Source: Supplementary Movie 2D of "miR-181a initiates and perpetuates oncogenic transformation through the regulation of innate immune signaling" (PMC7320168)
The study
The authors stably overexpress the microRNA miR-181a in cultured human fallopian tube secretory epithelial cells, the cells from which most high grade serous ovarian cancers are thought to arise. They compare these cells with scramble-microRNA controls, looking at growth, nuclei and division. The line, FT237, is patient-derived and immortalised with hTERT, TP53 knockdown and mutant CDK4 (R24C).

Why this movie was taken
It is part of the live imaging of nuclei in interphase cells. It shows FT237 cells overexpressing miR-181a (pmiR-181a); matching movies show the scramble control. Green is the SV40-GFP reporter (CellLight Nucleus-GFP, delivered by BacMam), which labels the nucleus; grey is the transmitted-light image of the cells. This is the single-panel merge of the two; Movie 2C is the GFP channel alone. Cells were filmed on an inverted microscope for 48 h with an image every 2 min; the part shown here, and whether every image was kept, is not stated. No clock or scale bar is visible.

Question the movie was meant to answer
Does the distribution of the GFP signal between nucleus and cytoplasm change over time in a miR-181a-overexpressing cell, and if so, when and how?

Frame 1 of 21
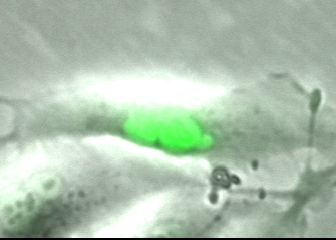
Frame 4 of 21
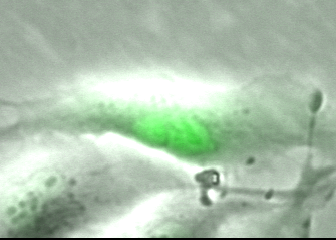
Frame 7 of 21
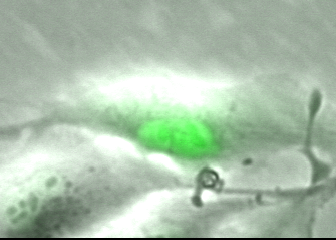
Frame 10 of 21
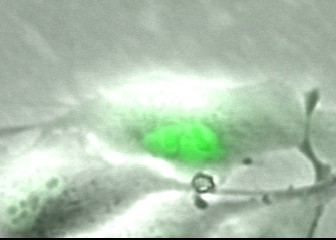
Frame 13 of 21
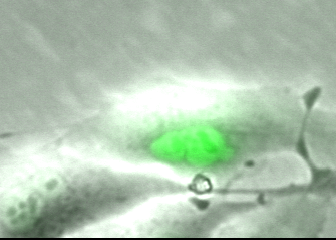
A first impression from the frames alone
Abrupt loss of nuclear containment in a spread interphase cell, then immediate recovery. Seen: SV40-GFP is concentrated in the nucleus at frame 1. At frame 2 the nucleus is much dimmer and the cytoplasm on both sides is brighter, and by frames 3 to 4 the nucleus is already brightening within the same notched outline. Established: soluble NLS-GFP behaves this way in transient nuclear envelope rupture. Inference: a hole opened and was largely sealed or narrowed within about one to two frame intervals. The background does not mention any rupture. The event falls between the first two frames, so there is almost no pre-rupture baseline.

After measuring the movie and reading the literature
Nucleus leaks, then slowly refills: already published
In one miR-181a-overexpressing fallopian tube cell the nucleus suddenly spills about half of its green reporter into the cell body and takes most of the movie to gather it back; the paper itself reports, illustrates and counts such nuclear membrane ruptures.

The decisive marker is missing: no membrane, BAF or cGAS signal was imaged, so a hole is inferred, and the count is one event in one cell with one frame before it.

A healthy nucleus keeps NLS-tagged GFP inside by import behind an intact envelope. In this miR-181a-overexpressing cell containment fails once, between the first two frames. Much of the nucleus is saturated in the merge, so I used the unclipped twin, Movie 2C.

Nuclear core brightness falls to 48% in one interval. Cytoplasmic signal more than doubles on both sides. A fixed-size nuclear mask holds 0.536 of the GFP before and 0.285 after; my earlier 0.47 to 0.18 was exaggerated by a shrinking outline. Total GFP changes by 3%. The reporter moved. A neighbouring nucleus, background and transmitted-light sharpness do not jump, which argues against focus or exposure. The cell stays spread and the nucleus keeps its lobes, unlike cells entering mitosis.

The same frame-to-frame measure finds this drop (ratio 0.60) and none like it in the pre-mitotic part of Movie 1B, a second miR-181a cell (lowest 0.94), or of scramble Movie 1A before mitotic rounding. The scramble cell of Movie 2A is also steady. So 1 of 2 miR-181a cells and 0 of 2 scramble cells: too few to support any effect of miR-181a.

'Immediate recovery' needs softening. Refilling begins by the next frame, so the hole had closed or narrowed, but half of the loss returns only at frames 6-7. Core brightness is back by frames 20-21, while the fixed-mask fraction regains about 89% of its loss. At 2-minute frames, unverified here although the sister Movie 2A has that clock, the half-time would be 8-10 minutes, like the fast class in lamin A/C-deficient cells, 13 +/- 6 min (PMC4962089).

A transient interphase envelope rupture explains this best. A knob at the right pole vanishes and returns; blebs often rupture (PMC13761373), but dilution alone would hide it, so I assign no site.

None of this is new. The authors call the movie 'nucleus rupture', report ruptures in 2% of control and 50% of miR-181a cells, show what appears by eye to be this cell in Fig. 3b and count events in Fig. 3c-d. Methods describe the assay. Only a one-cell recovery curve was not found in what I could read; the supplementary figures were unavailable. The finding is real, correctly interpreted and already in the source paper.

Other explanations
Mitotic envelope breakdown: <1%; this cell neither rounds nor divides, whereas Movie 1B rounds up within frames 67-71 as its nuclear outline is lost, as does Movie 1A.
Focus, exposure or splice artefact: about 1%; total GFP, background, neighbour and transmitted-light sharpness do not jump.
Temporary failure or reversal of nuclear transport with an intact envelope: about 2%; half of the reporter leaving within one interval is too abrupt (inference). The decisive test, a membrane or BAF/cGAS marker, cannot be run.
Cell shape change or nuclear rotation: <1%; would not raise cytoplasm on both sides with conserved total.

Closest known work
PMC7320168 (source; opened by passages): nearest; same movie, same interpretation. Left as new: at most the recovery curve of one cell.
PMC4962089 (opened): nearest outside paper; NLS reporter in lamin A/C-deficient cells, same sudden loss and gradual refill, fast half-time 13 +/- 6 min, slow 67 +/- 43 min, attributed to repair plus re-import. Differs in cell type and cause. Our 8-10 min (if 2-min frames) lies in the fast class.
PMC13761373 (opened): NLS-GFP in MEFs and HT1080; blebs mostly precede rupture and rupture repeatedly; relevant to the knob.
PMC5120486 (opened): lamin A/C-suppressed ovarian surface epithelial cells; nuclear herniation and micronuclei by H2B-GFP, no soluble-reporter leakage in the passages read.
PMC8657813 and PMC9617480 (abstracts only): repair machinery (ESCRT/BROX; lamin C with BAF and cGAS).

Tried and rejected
Measuring on the merge: 60% of nuclear pixels saturated in frame 1 and transmitted light contaminates the subtraction. Otsu outlines: swallow cytoplasm (8,602 px in frame 2). Edge-based outlines: good for core brightness, but shrink at frame 2, so their nuclear fraction (0.47 to 0.18) is replaced by the fixed-mask value (0.536 to 0.285). Single-exponential recovery: plateau 1.14 and time constant 14.2 intervals, outside the observed brightness; exponential plus line fits within 0.027, given no mechanistic weight. Left-arm emptying: cell drifts right and the arm retracts. First automated scan of 1A/1B: bright rounded cells enter the segmentation; replaced by green-minus-grey scan with a positive control. Total GFP in scramble Movie 2A falls 393k to 363k over 10 frames, so the total is not perfectly stable even without rupture; the 3% step here is within that drift. Literature searches: checks.

